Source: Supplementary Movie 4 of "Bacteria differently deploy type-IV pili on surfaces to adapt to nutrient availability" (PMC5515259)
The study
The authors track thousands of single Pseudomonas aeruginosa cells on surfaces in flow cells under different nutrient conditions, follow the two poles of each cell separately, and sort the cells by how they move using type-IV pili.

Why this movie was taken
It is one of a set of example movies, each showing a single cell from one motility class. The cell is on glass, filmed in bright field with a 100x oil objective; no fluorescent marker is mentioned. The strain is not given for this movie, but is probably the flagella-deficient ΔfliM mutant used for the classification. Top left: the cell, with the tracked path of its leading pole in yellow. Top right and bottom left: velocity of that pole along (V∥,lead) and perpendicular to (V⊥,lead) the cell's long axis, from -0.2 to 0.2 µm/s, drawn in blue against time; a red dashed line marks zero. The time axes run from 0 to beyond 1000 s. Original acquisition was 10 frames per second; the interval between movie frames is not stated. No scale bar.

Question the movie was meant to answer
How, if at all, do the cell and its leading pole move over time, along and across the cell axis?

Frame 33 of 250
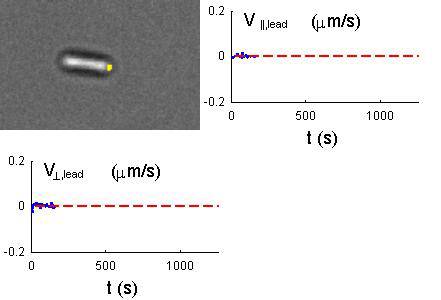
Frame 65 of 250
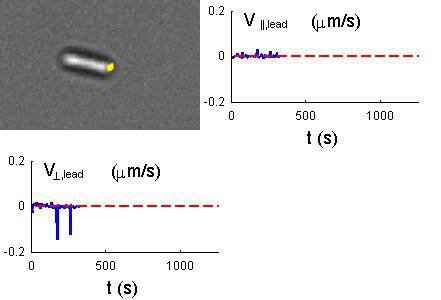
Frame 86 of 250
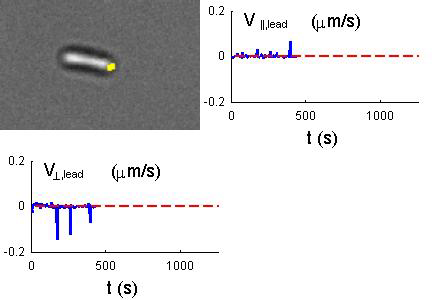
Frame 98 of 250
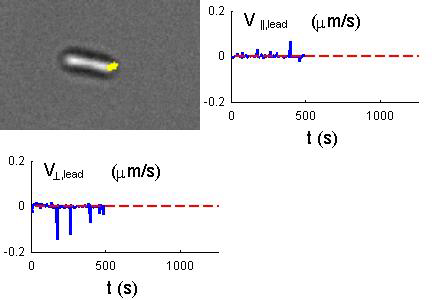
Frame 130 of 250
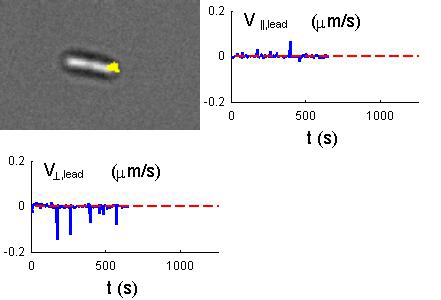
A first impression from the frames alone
Sawtooth rocking: slow turning one way, fast snaps the other, with eight same-sign jerks. Seen: sideways velocity spikes near 175, 260, 395, 460, 485, 570, 745 and 890 s all have the same sign, yet the pole is not carried steadily that way. Between several of them the rod turns slowly back at speeds hidden in the noise, then regains 4-5 degrees in one step (about 260, 460 and 695 s). Known: type-IV pili pull by retraction, and sudden release gives fast sideways slingshots. Inference: one steady tension, perhaps a slow or stalled retraction, winds the rod against an adhesion on one side, and repeated failure of that adhesion or of a pilus gives the same-sign snaps. A stalled cell would then be cyclically loaded rather than at rest. Passive adhesion creep with random bond failure is an alternative.

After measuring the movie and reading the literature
"Stalled" bacterium jerks both ways, not one-way sawtooth
One bacterium classed as stalled on glass twists in small jumps in both directions, larger than those of the one filmed cell without pili, but a one-way wind-up-and-snap cycle fits only two events and whether pili cause the jumps is untested.

The movie shows one growing rod of Pseudomonas aeruginosa classed as "stalling": held along its length on glass and not moved by its pili. The first reader saw sideways jerks of one sign and proposed that the rod is slowly wound one way and snaps back.

The evidence goes mostly against that. I tracked the rod itself. Of 21 angular steps above 2 degrees, 11 go one way and 10 the other. Fast return outweighs slow creep, 34 degrees to 20. Only five of the eight plotted spikes match movement of that pole in the common direction, and over the record the plotted velocity does not follow the visible steps. What survives is narrow: all four steps of 3 degrees or more share a direction, and two, at 460 and 695 s, follow a clear slow counter-turn. The asymmetry has p=0.023, but 0.069 in the claimed window and 0.14 without the two largest events. Other fits agree on the large steps but count the smaller ones differently.

The steps themselves are real. The one filmed cell without flagellum or pili shows none above 2 degrees in 299. When I put the first cell's rotation into that cell's frames, all 21 large steps came back. Cruder fits of the pilus-less cell did report large steps, which match neither each other's counts nor the template; I read them as fit failures. A second stalling cell, in Movie 10, also rocks both ways, well above its noise (1.7 against 0.36 degrees).

Cause is untested. A quiet pilus-less cell suggests weak pilus pulling, but that is one cell against one, and it may simply stick better. Against pili, the second stalling cell has almost no signal from FimX, a protein needed for pilus assembly, yet rocks more; and in the paper every cell lacking pilin or FimX falls in this class. So I put pilus pulling and passive bond changes level, about 40% each, growth-driven rupture lower, and the ratchet at 5%.

Figure 1e already plots the spikes, without comment and on an axis ending near 800 s instead of 1250 s. The nearest paper I opened, PMC5385500, describes sudden pilus release with rotation and trapped cells in a tug-of-war. What is left as new is small: two of two stalling cells are not still, but rock in steps. Labelled pili and many matched mutant cells would decide why.

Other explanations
1. Passive: loosely held, growing rod with adhesion bonds breaking and re-forming, Brownian turning or flow, no pilus force. About 40%, level with the pilus reading. For: two-way steps; Movie 10 cell rocks with near-zero FimX; IIb occurs without pili. Against: the one pilA cell is quiet, but may simply be held better.
2. Growth-driven tension with bond rupture (PMC5856753): about 12%. For: 24% elongation, polar pivot. Against: pilA cell lengthened 20% without steps >1.04 deg; large fast rotation both ways.
3. First reader's ratchet, one steady tension with same-sign snaps: about 5%. For: 2 good cycles; all 4 steps >=3 deg one way. Against: 21 steps split 11:10, V spikes 5 of 8.
4. Artefact: under 3% for the steps (three fits agree, stage drift cannot rotate a cell). The V spikes are a poor guide: 0.147 um/s goes with 2.4 px, 0.033 with 5.7 px; sparse sampling of a denoised full-rate trace is my inference.

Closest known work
Nearest: PMC5385500 (opened, passages): two opposed taut pili, slow loading, sudden release, fast jump with rotation; tug-of-war gives trapped cells with small steps. Same: slow/fast turning in a non-travelling cell. Left as new: only that two cells classed as stalled (IIb) rock stepwise both ways.
PMC4263163 (opened, passages): slow pulls and slingshots, tested with pilA fliM; crawling cells.
PMC5856753 (opened, passages): polar adhesion, growth tension and bond rupture, incl. P. aeruginosa; no single-cell rocking in passages read.
Jin 2011 PNAS slingshot: not found, known only as cited.
PMC5515259: source, opened.

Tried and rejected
Yellow trail as direction: 30 usable frames, too coarse. V-perp as proxy for motion: no correlation. Movie 3 tracked cell: 47 steps, overlay interferes; Movie 2: lost. Cross-checks of pilA quietness failed: core moments gave 1 up and 1 down step >2 deg; fixed-window edge 74 of 299 >2 deg, up to 14 deg (the window does not follow the cell); moving-window edge 21 v 19 and core 6 v 8 >2 deg, r with template steps -0.12 and 0.17. They disagree with the template; I read them as fit failure on a shorter cell with bright polar spots, so quietness rests on the template and its injection test. Movie 10 dark-core moments confirm its template steps (|r|=0.95; opposite sign convention). Micrometre sizes not claimed.

